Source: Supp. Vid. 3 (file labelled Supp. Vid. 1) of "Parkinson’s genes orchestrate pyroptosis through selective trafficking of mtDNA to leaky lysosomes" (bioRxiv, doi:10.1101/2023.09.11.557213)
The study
The authors express the mitochondrial SUMO ligase MAPL from an adenovirus in cultured human cells, which kills them, and ask how this death works and what happens to mitochondrial DNA (mtDNA).

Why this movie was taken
It belongs to the live imaging of mtDNA, mitochondria and endolysosomes after MAPL expression (probably U2OS cells, about 24 h). It is a single small cropped spinning-disk confocal field (100x objective), 118 by 116 pixels, 81 frames. Colours are not labelled; from the methods, green is probably PicoGreen (DNA), magenta MitoTracker Deep Red (mitochondria), and blue an endolysosome label (LysoTracker Red or dextran). Green over magenta looks white. The methods give 1 frame per 1.5 s for videos, so about 2 min if played at the acquired rate. No clock or scale bar is visible.

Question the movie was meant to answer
Where are the DNA, mitochondrial and endolysosomal signals relative to one another, and does this change over time?

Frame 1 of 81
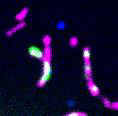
This is a patch of cytoplasm from a cell probably made to overexpress MAPL, a SUMO ligase anchored in the outer mitochondrial membrane that promotes fission in other work. Normally, mtDNA is packed with TFAM into nucleoids in the matrix, behind two membranes, so the DNA dye should appear as small spots inside tubules. MitoTracker accumulates where membrane potential is maintained, while endolysosomes receive and degrade material, including mitochondrial cargo. The movie asks whether DNA stays in mitochondria, leaves them, or meets endolysosomes.

The mitochondria here are mostly short rods and a dot, consistent with a fragmented network, though one field without a control cannot assign that to MAPL. They still hold MitoTracker. The longest tubule carries discrete DNA spots within its width, the ordinary nucleoid arrangement, while several fragments show no detectable DNA. The central mitochondrion differs: DNA fills a long stretch of its lower arm and a side bud, and in both places DNA signal extends past the MitoTracker edge. This could be enlarged nucleoids, matrix that has lost MitoTracker, or DNA leaving; movement between sequentially captured channels could also offset them. A faint endolysosomal signal touches the DNA-rich bend. The brightest endolysosome, free in the cytoplasm, carries no DNA signal, but a dimmer one near the lower mitochondria carries a weak one with no mitochondrion against it: perhaps DNA taken up earlier, perhaps trapped dye. Contact at this resolution does not show transfer.

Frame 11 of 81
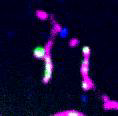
The central mitochondrion has drawn out its DNA-poor upper arm, and the tip has met an endolysosome. About midway through the interval the endolysosome shifts to the tip, and the two then stay together while moving, which suggests a tether or shared transport more than chance crossing. The arm thins as it lengthens, probably pulled along microtubules. Meanwhile the two upper fragments come together and send out a thin process toward this tip; they now nearly meet, but fusion is not shown.

The DNA does not follow: it stays in the lower arm and in the side bud, which has rounded up but remains attached. DNA edges beyond MitoTracker switch sides on the lower arm and come and go on the bud and at the neighbouring tubule's tip, so motion between channels is a likely cause and the case for DNA leaving weakens. The endolysosomal signal at the DNA-rich bend did not persist; the lasting contact is with the DNA-poor end.

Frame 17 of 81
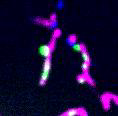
The endolysosome is switching partners, so I should correct my last note: its contact with the DNA-poor arm tip did not last. It separates almost at once, approaches the small MitoTracker dot, overlaps it, then emerges on the side facing the DNA-bearing neighbouring tubule. The dot persists, with no sign of digestion, so passing contact or overlap in depth explains this better than engulfment.

That tubule then bends quickly toward the pair, bringing its terminal DNA spot beside the endolysosome. The DNA now extends past the MitoTracker edge, probably at a nucleoid-bearing tip. It could be emerging, but the displacement coincides with rapid movement, so channel delay remains a strong alternative; no DNA enters the endolysosome.

The upper fragments merge in outline, while the central arm's tip draws back and rounds up. A second endolysosome occupies the gap, but these frames cannot show whether it helped separate them. The DNA-filled bud stays attached.

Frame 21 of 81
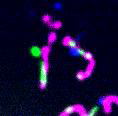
The central mitochondrion's DNA-filled bud now looks separate from its MitoTracker-positive body. Its DNA lies within MitoTracker just before, then appears beside the shaft as a compact ball without detectable MitoTracker. This is the strongest candidate yet for mtDNA leaving, perhaps through the outer membrane or in a pinched-off, depolarised compartment. But the jump is abrupt, and DNA in the lower arm shifts the same way, though less, so a fast swing between channels could explain it. Whether the ball stays outside will decide. No endolysosome touches it.

The neighbouring tubule argues the other way: its tip DNA is back within MitoTracker, so my earlier suggestion of emergence there weakens. The tip joins the small dot and the two then move together, suggesting fusion or tethering. The endolysosome overlaps the tip DNA, then slides along to the next spot, leaving the first in place. Meanwhile the tubule's lower fork collapses and it curls into a hook.

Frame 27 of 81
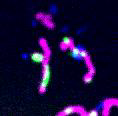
The DNA-filled bud is still mitochondrial: MitoTracker returns throughout it in the very next frame and stays, so my suggestion that its DNA had left was wrong. Another DNA-rich rod by the lower mitochondria regains MitoTracker at the same moment, and lower-arm DNA later shifts to the opposite edge. Motion between channels explains this better than repeated exit and re-entry. The bud remains a swollen side compartment against the shaft, probably holding clustered or enlarged nucleoids in polarised matrix. An endolysosome now waits beside it, but a gap remains.

On the neighbouring tubule, the endolysosome settles over the second DNA spot for several frames, longer than a brief crossing, then spreads to both sides of the tubule. In that last frame the second spot suddenly widens, its signal spilling past the tubule's edge into the area the endolysosome covers, after several frames of constant size. A nucleoid may be spreading, or a second DNA focus may be appearing beside it at the contact; one frame cannot tell these apart. The tip spot ends up on a sharp bend, protruding past MitoTracker only in this frame, so release is unproven.

The central arm briefly meets the upper fragments, then parts, consistent with transient contact or kiss-and-run fusion.

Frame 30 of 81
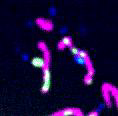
A small DNA focus separates from the neighbouring tubule's second DNA spot and travels with the endolysosome, the best hint so far of DNA reaching this compartment. It first shows as a lobe of that spot on the endolysosome's side, then stands clear one frame later without detectable MitoTracker as the endolysosome slides along the tubule's inner side. This same endolysosome was equally bright in its own label when free in the cytoplasm earlier and showed no DNA signal, so bleed-through between labels cannot explain the focus. The tip, second and third spots all remain, the second no dimmer than before its brief swelling, so no whole nucleoid was lost. A fragment could have been taken up, but DNA already inside the endolysosome and hidden behind the tubule, or dye gathered there, would look similar. In other cells, damaged nucleoids are handed to endosomes (PMC9640553), so the route is plausible.

The second spot now sits on a thin, MitoTracker-poor neck where the endolysosome had rested. In other cells, lysosome contacts mark fission sites; here the tubule has not clearly divided.

DNA at the tip again overlaps MitoTracker, weakening the case for release there. The central bud stays attached and polarised. Below, a mitochondrion without detectable DNA advances bend-first as a hairpin, probably pulled by motors at its bend.

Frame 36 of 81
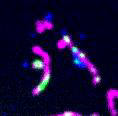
The endolysosome on the neighbouring tubule keeps its DNA focus throughout, and the focus travels with it, so noise or a chance crossing now looks less likely. The endolysosome, perhaps two close together, stretches along the tubule until one part overlaps the second DNA spot on the thin neck and another holds the focus. The tip, second and third spots all remain. Uptake of a small DNA fragment therefore stays possible, since the focus first appeared against the second spot, but its passage through the membranes is not resolved, and dye held by the endolysosome would look similar.

The central mitochondrion bows into a C, probably under cytoskeletal force. A stretch of its lower arm is repeatedly DNA-rich but MitoTracker-poor, between polarised ends; MitoTracker there falls to about half the level in the upper arm. Motion between channels may add to this, but crowded nucleoids could also displace cristae locally. The bud stays against the shaft with MitoTracker inside and continuous signal between them, so there is no sign of scission. No endolysosome touches it.

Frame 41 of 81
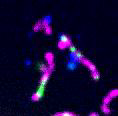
The central mitochondrion's bud probably leaves the focal plane rather than losing its contents. Its DNA and MitoTracker dim together, return together once, with MitoTracker then continuous to the shaft, and dim again. Digestion or depolarisation would not reverse so quickly. Meanwhile the C straightens, its upper end rounding into a bulb. The DNA-rich stretch of its lower arm stays MitoTracker-poor between polarised ends throughout this movement, so a real local change, perhaps crowded nucleoids displacing cristae, now looks more likely than channel delay alone.

On the neighbouring tubule, the endolysosome slips off the second DNA spot, which remains on an almost MitoTracker-free neck. Its own DNA focus falls to less than half its peak brightness within about two frames and spreads into a diffuse signal at the endolysosome's far end. The endolysosome's own label stays as bright as before, so loss of focus alone fits poorly; a captured fragment may be dispersing or being degraded inside it, though dye redistribution fits too. A second, dimmer endolysosome moves onto the tip DNA and stays, without visible removal of that spot.

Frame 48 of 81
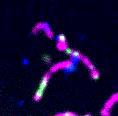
The central mitochondrion extends its DNA-poor upper end toward the neighbouring tubule's endolysosome. It leans at first, then within a frame or two bends sharply and reaches it, probably through motor pulling or a tether. Its DNA remains in the lower arm, so this contact again involves the end without detectable DNA. MitoTracker partly refills the DNA-rich stretch, so depletion there is not fixed.

As the arm swings away, the bud reappears beyond a clear gap, dim and with little MitoTracker. This strengthens the case for scission, perhaps into a small DNA-containing, depolarised fragment, but a thin or out-of-focus connection could remain. No endolysosome touches it.

On the neighbouring tubule, the second DNA spot persists on its thin neck between polarised segments, with the endolysosome beside it; division is not evident. That endolysosome keeps its diffuse DNA-channel signal, so degradation is not shown. The tip's dimmer endolysosome comes and goes rather than staying, as I wrote, and the tip DNA survives.

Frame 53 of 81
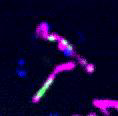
The endolysosome on the neighbouring tubule proves to be two compartments, and they part with different contents. The one with DNA-channel signal detaches, compacts with its signal drawn briefly back into a spot, and heads away, probably toward the lower mitochondria. Over the next two frames that signal falls by more than half, although the endolysosome's own label stays bright, so its DNA may be dispersing or degraded, or have moved to another depth within it. The other compartment, with no clear DNA signal, stays between the tubule and the central arm, then remains with the tubule when the arm lets go. The DNA signal therefore belongs to one endolysosome and leaves with it. That fits captured mtDNA being carried off, but dye accumulation remains possible, and passage out of the mitochondrion was not resolved.

The tubule has not divided at its neck: the gap shortens and the second DNA spot again overlaps MitoTracker, so matrix probably stayed continuous. Its tip DNA briefly protrudes, returns, then leads the tip into contact with the upper fragments; fusion is unproven. Its far arm thins behind a rounded end.

The separated bud still shows flickering MitoTracker, so I overstated its depolarisation. It then vanishes within a frame. An endolysosome passes nearby without overlapping it, making defocus likelier than digestion.

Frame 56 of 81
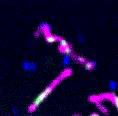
The central mitochondrion swings its DNA-poor upper end into brief contact with the neighbouring tubule's thin arm, then withdraws lengthwise. Both keep their shape, which suggests touching or a short tether rather than stable fusion. The tubule's endolysosome stretches into the opening gap, so it may still bridge them, but carries no clear DNA signal.

In the lower arm, DNA lies along one edge for two frames, then largely overlaps MitoTracker again as the mitochondrion moves. The matrix there is therefore probably still polarised, and channel delay explains the displacement better than release. The bud briefly reappears as a faint DNA signal, then fades, supporting defocus over digestion.

The neighbouring tubule's tip stays joined to the upper fragments, with its DNA spot now inside MitoTracker at the junction. Lasting contact favours fusion, though matrix mixing is not shown. Two endolysosomes near the bud draw together, possibly docking. Another emerges beside the lower hairpin without evident DNA signal; I cannot tell whether it is the earlier carrier.

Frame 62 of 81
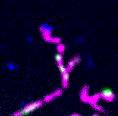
The neighbouring tubule's three brightest nucleoids slide together into a new branch, and the endolysosome beneath may be pulling it out. The endolysosome slides past the central mitochondrion's tip and away; the third DNA spot of the tubule jumps to where it had rested and briefly lacks detectable MitoTracker. One frame later a MitoTracker-positive process reaches that spot and thins toward the departing endolysosome, so the nucleoid lay in a fast-moving, narrow tubule, not in the cytosol. The tip, second and third spots keep their order and relative brightness as they follow, surge down the branch, then recoil a little once the endolysosome disappears and the branch thickens into the stem of a Y. The matrix and its nucleoids thus seem drawn along as one string. In other cells, motors pull tubules that carry nucleoids (PMC7478960); no motor is labelled here. The stem touches the central mitochondrion, but later gaps argue against stable fusion.

Above, the tubule parts from the upper fragments within a frame, weakening my case for lasting fusion; brief fusion followed by fission remains possible. The tip nucleoid has moved to the Y's left arm, leaving those fragments without detectable DNA, and the small dot, still on that arm, drifts back up to touch them.

The paired endolysosomes separate, so they had not fused. The lower hairpin exposes a large DNA cap protruding past MitoTracker at its rounded end: an enlarged nucleoid, release or channel delay.

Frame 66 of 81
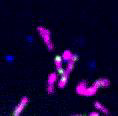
The central mitochondrion divides, and the products differ in DNA content. After thinning over the preceding frames between its DNA-rich lower arm and DNA-poor upper end, it parts there within one frame. The two sides draw apart, leaving a polarised daughter without detectable nucleoids; no endolysosome is visible at the break. Constriction followed by recoil favours fission, possibly Drp1-driven and MAPL-promoted, though neither is labelled. The daughter swings against the Y's neck, then lies alongside without clear fusion.

The small rounded dot, which joined the tubule early and has ridden on it since, pulls off the Y's left arm and also parts from the upper fragments, standing alone for about two frames while those fragments turn into a rod. It loses and regains contact quickly, so it was probably tethered rather than fully fused. The dot then reaches the Y's other branch tip, where a DNA spot is now clearer and endolysosomal signal appears beneath the dot. The Y's neck spot persists as MitoTracker dims and partly recovers around it, so it is probably still inside a thin tubule.

The lower hairpin's DNA cap falls back within MitoTracker for two frames and protrudes again, weakening release. It then disappears abruptly as MitoTracker there dims, so tilting out of focus is likelier than degradation.

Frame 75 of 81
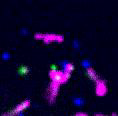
The DNA-poor daughter appears to rejoin a nucleoid-bearing network. Its end meets the Y's stem within a frame; the two then form a continuous tubule that bends and moves as one for about 12 s, longer than earlier contacts. Late on, the Y's DNA spots slide together again: the stem spot, until then at the junction, passes beyond it onto the daughter's side and is last seen as a faint blur along the joined shaft, while the neck spot takes its place. This favours fusion and hints that a nucleoid entered the DNA-poor part, though overlap in depth is possible and matrix mixing is not shown. After force-driven fission in other cells, fragments without mtDNA often fuse, mostly with partners that carry it (PMC10998583). The rounded dot likewise settles onto the Y's left arm, with an endolysosome lodged between the branches.

That arm's tip DNA stays with MitoTracker until the last frame, with only a brief earlier protrusion, then appears outside it. Release is possible, but earlier protrusions here reversed. To the side, a large DNA ball with MitoTracker along one edge appears, preceded by a faint haze nearby. It is probably the lost bud returning to focus, which would mean its DNA was not digested; identity is uncertain. No endolysosome touches it.

The lower hairpin unfolds and extends a thin arm to an endolysosome, consistent with tethering or shared transport.

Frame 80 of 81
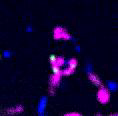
The left arm of the Y keeps its DNA: the tip spot overlaps MitoTracker again one frame after appearing outside it, and stays at the tip with only slight protrusions. A nucleoid held in a narrow tip explains this better than release. The arms open around a dim endolysosome, while the dot, stem and DNA spots at junction and right tip stay joined, further supporting fusion. The spot last seen blurring along the stem does not return; the stem itself is dim and blurred, so it is probably out of focus, but its fate is unknown.

The large DNA ball moves rapidly away. Its DNA leads, and MitoTracker reaches nearly the same place one frame later, as expected if a polarised, DNA-containing fragment moves between channel exposures. It passes an endolysosome without evident capture, and a DNA signal at the field's edge is probably the same fragment leaving.

The hairpin's arm and its endolysosome separate slightly, then meet again before the endolysosome dims, so the contact is loose.

Overall, most DNA stays with mitochondria; the endolysosome that gained a DNA focus at a nucleoid and carried it off remains the best, unproven hint of transfer.

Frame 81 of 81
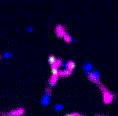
The Y-shaped mitochondrion keeps its nucleoids as the movie ends. Its left-tip DNA lies fully within MitoTracker again, so the last slight protrusion there was not release, and the junction and right-tip spots also remain. Its stem narrows toward an endolysosome now touching its end, probably a tether, but no DNA is seen at this contact.

The hairpin's arm regains its endolysosomal contact: the endolysosome at its tip brightens, probably by refocusing, and a second overlaps the arm's end. As the one beside the rounded body vanishes in the same frame, it may have slid along the arm, although one frame cannot show the path. The DNA-free upper fragment pinches into two lobes, perhaps pre-fission.

At the field's edge, MitoTracker appears where DNA signal had been one frame earlier, which supports the departing fragment still being polarised.

Endolysosomes thus repeatedly meet mitochondria, but mtDNA transfer remains unproven, and without a control none of this can be assigned to MAPL.

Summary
In this patch of cytoplasm, probably from a MAPL-expressing cell, short mitochondria keep MitoTracker, and thus membrane potential, while they move, bend and contact each other and endolysosomes. If frames are 1.5 s apart, the movie lasts about 2 min. At the start, DNA sits as spots in the neighbouring tubule and fills a stretch and a side bud of the central mitochondrion. An endolysosome without DNA signal settles over one tubule spot; the spot swells at frame 27 (~39 s), and by frame 29–30 (~42–44 s) a small DNA focus travels with the endolysosome. The focus becomes diffuse by frame 38–41 (~56–60 s), detaches with one endolysosome at frame 49 (~72 s) and fades as it leaves. The bud appears separated at frame 48 (~70 s), dim and mostly out of focus. The tubule's three nucleoids slide into a new branch between frames 56 and 62 (~83–92 s). The central mitochondrion divides between frames 62 and 63 (~92–93 s), and its DNA-poor daughter apparently fuses with the nucleoid-bearing Y from frame 67 (~99 s). Probably motors and tethers drive the movements; none is labelled.

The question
Partly. Most DNA signal stays with MitoTracker-positive mitochondria throughout (frames 1, 27, 48, 62, 81). It often protrudes past their edge, but protruding DNA is covered by MitoTracker in the next frame about three times as often as in the previous one (38% against 11% of its area), as expected if DNA is imaged after MitoTracker in each frame. Delay therefore explains many protrusions better than release. Endolysosomes lie mostly beside mitochondria, and their contacts change constantly: they overlap a DNA-bearing tubule (frame 27), bridge two mitochondria (frame 48) and touch tips (frame 81). One gained a DNA focus while resting on a nucleoid and carried it away (frames 27–51). It had been equally bright in its own label, without DNA signal, before that contact, so bleed-through is excluded; but the nucleoid did not visibly shrink and passage through the membranes was not resolved. Another, near the lower mitochondria, held weak DNA signal from the start (frames 1–6); other endolysosomes seen clear of mitochondria lacked it. Another movie of the study shows strongly DNA-positive endolysosomes beside negative ones. Uptake is thus plausible, as damaged nucleoids pass to endosomes in other cells (PMC9640553), but unproven. Without a known control field, MAPL's role cannot be judged. Dye identities are also inferred.

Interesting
1. Fission yielded a daughter without detectable DNA, which then apparently joined a nucleoid-bearing tubule (frames 63–75), and one of that tubule's nucleoids slid past the junction before blurring out. In other cells, fragments without mtDNA made by pulling often fuse, mostly with mtDNA-bearing partners (PMC10998583). I am fairly confident of the division, moderately of the fusion, less of nucleoid entry. Matrix photoactivation with TFAM labelling would test mixing, with catalytically inactive MAPL as control.

2. A long DNA-rich stretch loses MitoTracker to about 40% of its surroundings (frames 37–42), having been at about 75% early on, then partly recovers. Crowded or enlarged nucleoids may displace cristae. Confidence is moderate: the loss persists across the arm's width, so channel delay cannot be the whole cause, but tilt might contribute. Simultaneous-channel imaging, then correlative electron microscopy, would separate these.

3. A branch extends behind a departing endolysosome, and three nucleoids slide into it in order, then recoil slightly (frames 56–62). Nucleoids in other cells ride in tubules pulled by kinesin (PMC7478960); here an endolysosome may supply the pull. Confidence is good for the sliding, low for the cause, from one event. Fast volumetric imaging, with microtubules depolymerised or tethers such as Rab7 perturbed, would test it.

